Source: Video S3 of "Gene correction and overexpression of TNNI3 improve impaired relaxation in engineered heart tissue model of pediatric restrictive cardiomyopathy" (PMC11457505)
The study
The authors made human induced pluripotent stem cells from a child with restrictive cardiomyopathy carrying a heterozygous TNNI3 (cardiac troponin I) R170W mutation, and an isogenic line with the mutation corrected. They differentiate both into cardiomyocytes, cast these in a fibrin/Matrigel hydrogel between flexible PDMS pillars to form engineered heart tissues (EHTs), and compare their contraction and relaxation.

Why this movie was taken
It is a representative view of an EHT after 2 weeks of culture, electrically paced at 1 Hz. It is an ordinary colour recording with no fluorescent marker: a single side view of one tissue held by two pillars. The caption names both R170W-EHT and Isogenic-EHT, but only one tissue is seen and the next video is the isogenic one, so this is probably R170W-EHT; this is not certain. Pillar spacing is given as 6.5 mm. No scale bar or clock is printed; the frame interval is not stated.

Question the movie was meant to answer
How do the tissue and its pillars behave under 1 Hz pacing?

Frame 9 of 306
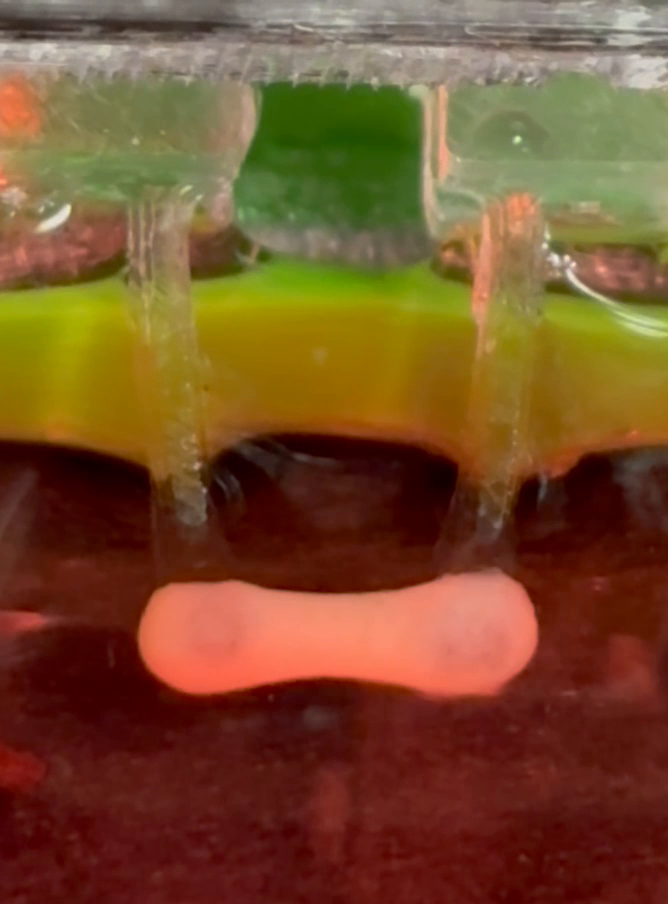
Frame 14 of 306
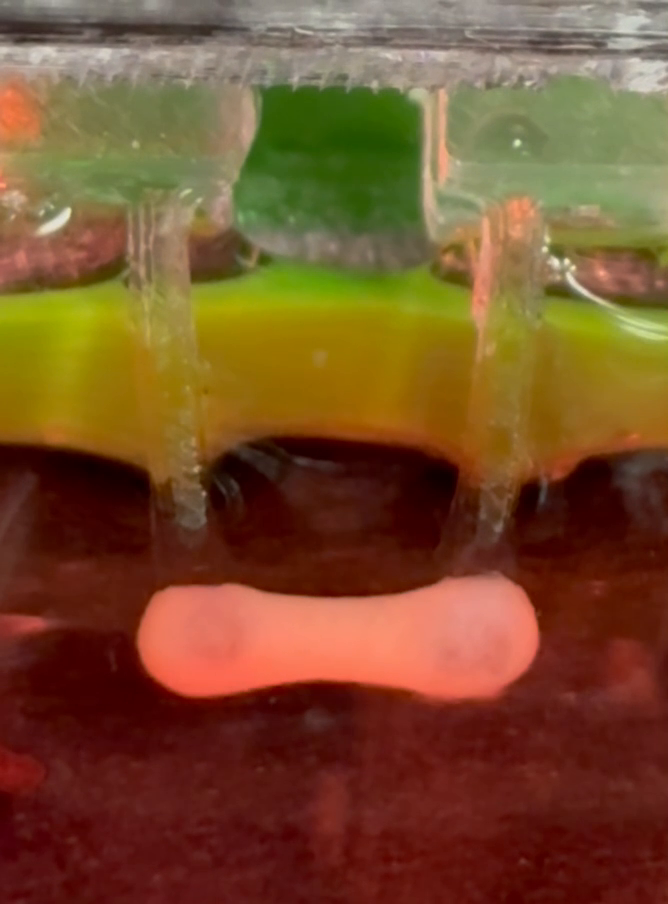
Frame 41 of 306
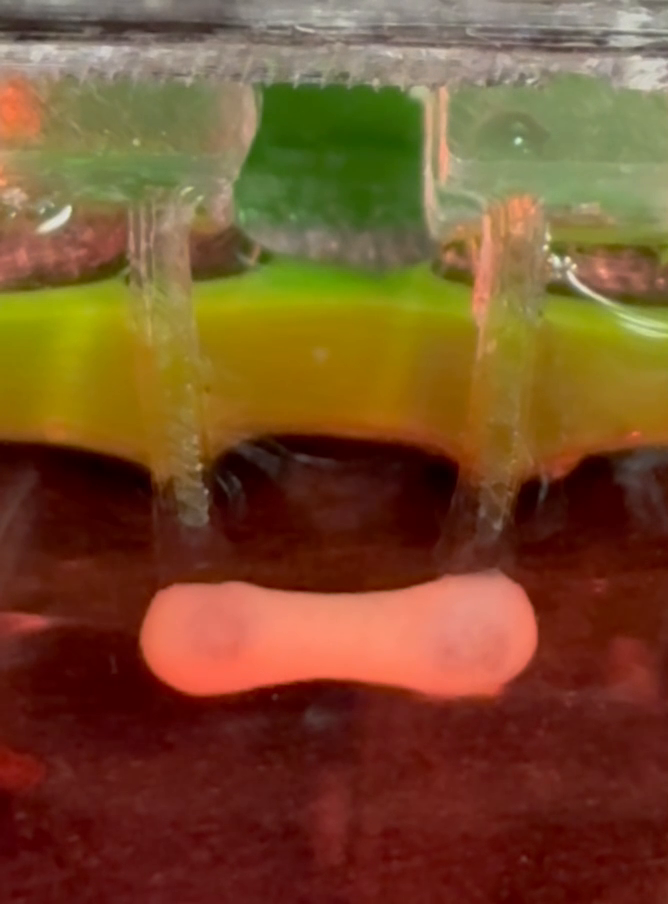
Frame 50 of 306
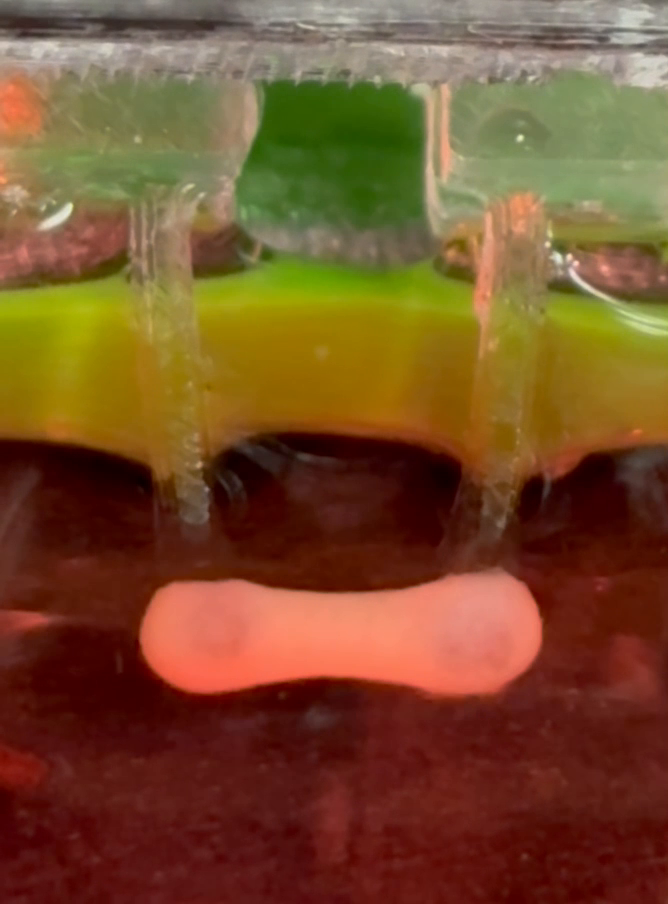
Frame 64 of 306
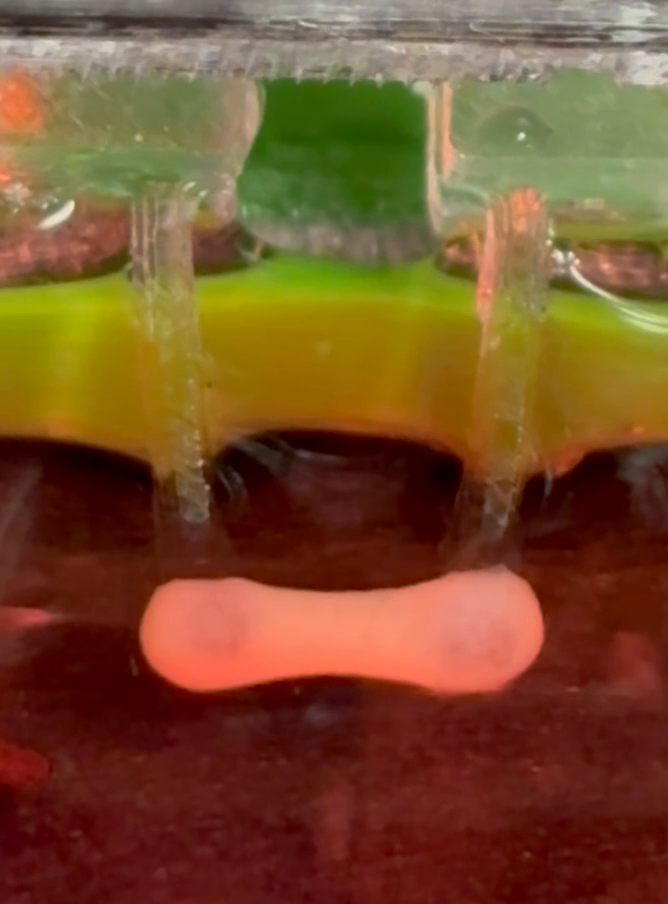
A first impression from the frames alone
Strong beats peak late and weak beats peak early. From the peak frames in the notes, the intervals leading to the nine complete peaks are about 34, 28, 30, 31, 30, 26, 34, 28 and 31 frames. The two longest intervals lead to the two largest strokes (2.8 and 3.2%), and the three shortest lead to the three smallest (1.3, 1.3 and 1.0%). The time from longest to shortest length also runs from about 11-12 frames in the weak beats to about 15 in the strong ones. Peak times are uncertain by a few frames and there are only nine beats. Established knowledge: heart muscle often contracts more strongly after a longer interval, but fixed 1 Hz pacing should keep electrical intervals equal. Inference: either activation is not strictly paced and interval-dependent force is at work, or a second contraction shifts the apparent peak as it adds or subtracts. This relation is not explained in the background and could separate the mechanisms.

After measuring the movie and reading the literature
Steady beat onsets, but strong beats peak late
In one strip of engineered heart muscle paced once a second, all nine complete beats started on time to within about two frames, yet their size varied threefold and the biggest kept shortening longest; why is not settled.

Limits first: one strip, nine complete beats, no voltage, calcium or stimulus record. The cause is untested.

The strip in Video S3 does not beat evenly. Its nine strokes run from 3.8 to 11.1 px (CV 0.42), after correction for hand shake; texture, edges and pillars agree.

The first reader's relation holds. Intervals between shortest states run from 26.7 to 33.9 frames and rise with the stroke of the beat they end (r=0.89, p=0.003, n=8). Shortening lasts 11.3-12.5 frames in the three weakest beats and 15.9-16.2 in the three strongest.

Onsets do not follow. By maximum acceleration, 8 of 8 onset intervals are 28-32 frames, 29-31 by edges, with no significant relation to stroke, though the edge trace has a weak trend (r=0.69, p=0.06). So force following a longer pause is unlikely: what moves is the end of the contraction.

Two pictures compete for the rest. In one, an extra contraction overlaps the paced one. A paced train plus extra events at free times explains 96% of the variance with trough error 0.48 frame. Uniform twitches scaled in size and duration, with as many parameters, explain 93% with error 1.17, little better than even spacing (1.28). In space, the non-periodic part weighs three times more, relative to the paced part, in thickening of the waist than of the right shoulder (95% 2.4-4.3), and the waist peaks later in 8 of 9 beats.

Several measurements go against an independent second rhythm. The waist rises on 9 of 9 paced beats; 5 of 6 fitted extra events lie within 6 frames of a paced crest; only beat 5 shows a large waist lag (9 frames); one spatial mode carries 91% of the thickness field; a strictly periodic second train fits worse (0.886); periods of 46 and 59 frames fit the waist equally. These also suit alternans that is stronger at the waist. Each stroke is negatively related to the last (r=-0.76), although the strong-weak order breaks midway. I keep "regionally uneven contraction at steady capture" (0.65) and leave its form open.

It repeats in 0 of 3 other EHT movies (CV 0.02 each), one of them R170W, so no mutation effect is claimed. Passages read, Figures 3-5 and the supplement text do not report it. Irregular conduction in EHTs and alternans in human cells are known. Left as new is the steady-onset, late-peak relation in this strip. The movie offered as representative is atypical among the four EHT movies measured.

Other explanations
1. Irregular activation with interval-dependent force (reader's first mechanism), 0.05. For: peak interval tracks stroke (8 intervals). Against: 8 of 8 onset intervals 28-32 frames, no significant relation to stroke; edge trend r=0.69, p=0.06 remains.
2. Uniform alternans with incomplete relaxation, 0.18. For: each stroke is negatively related to the previous (r=-0.76, p=0.027, n=8); 59-frame component in waist and right shoulder; 91% single spatial mode; 5 of 6 fitted extra events sit near paced crests. Against: strong-weak order breaks in beats 3-6; size-and-duration scaling misses the trough shifts (1.17 against 0.48 frame); regional ratio 3.3.
3. Waveform geometry (big flat-topped beats peak later), 0.10. For: could give part of the delay. Against: maximum-speed-to-trough time also grows (r=0.87, p=0.0025); does not explain the threefold stroke range.
4. Camera shake, zoom or frame jumps (220-221, 241-242), 0.02. Against: three corrected readouts agree.
5. R170W genotype as cause (separate question), 0.05. Against: the other R170W EHT movie is regular (stroke CV 0.020), and the label of S3 is uncertain. 1 of 1 irregular strip against 1 of 1 regular mutant strip: no group claim possible.

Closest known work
Nearest, PMC8828044 (passages opened): human fibrin EHTs, spontaneous rate 0.5-0.8 Hz, paced at 1 Hz; describes varying conduction with some irregularity, and weaker force with end-pacing. Same: preparation and dyssynchrony. Left as new: in one strip, steady onset with peak time tracking stroke, and a regional difference in thickening.
PMC11666346 (passages opened): alternans in human iPSC cardiomyocytes and cell sheets under isoproterenol, including 1.5 Hz pacing. Same: alternating strength at fixed pacing. Differs: drug-induced; no stroke-peak-time relation in passages.
PMC8041714 (passages opened): omecamtiv raises calcium sensitivity, slows relaxation, evokes periodic alternans. Differs: drug, canine cells, rat heart.
PMC4718533 (passages opened): BRAF-mutant tissue, altered capture; spontaneous-rate variability not above wild type.
PMC12500491, PMC4160570: abstracts only; pulsus alternans in patients; aftercontractions in rat EHT.

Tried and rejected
- My earlier wording, a waist "rhythm of its own": narrowed, since the waist rises on 9 of 9 paced beats and 5 of 6 fitted extra events sit near paced crests.
- Horizontal texture flow in the waist: gives displacements larger than the whole strip's shortening (aperture effect); column thickness used instead.
- Strictly periodic second train: R2 0.886.
- Waist minus scaled right shoulder: crests 24-42 frames apart, no clean second rhythm.
- 60-frame twitch model degenerate. The amplitude-only curve of a check also rests on limited starts and one twitch shape; its duration factor is unused.
- S6 interval of 27.6 then 31.2: near-duplicate frame pairs (27) are a possible cause, not traced frame by frame.
- S4 thickness control: almost no residual, so it cannot test the regional split.
- S5/S6 first attempt failed on a function argument; redone.

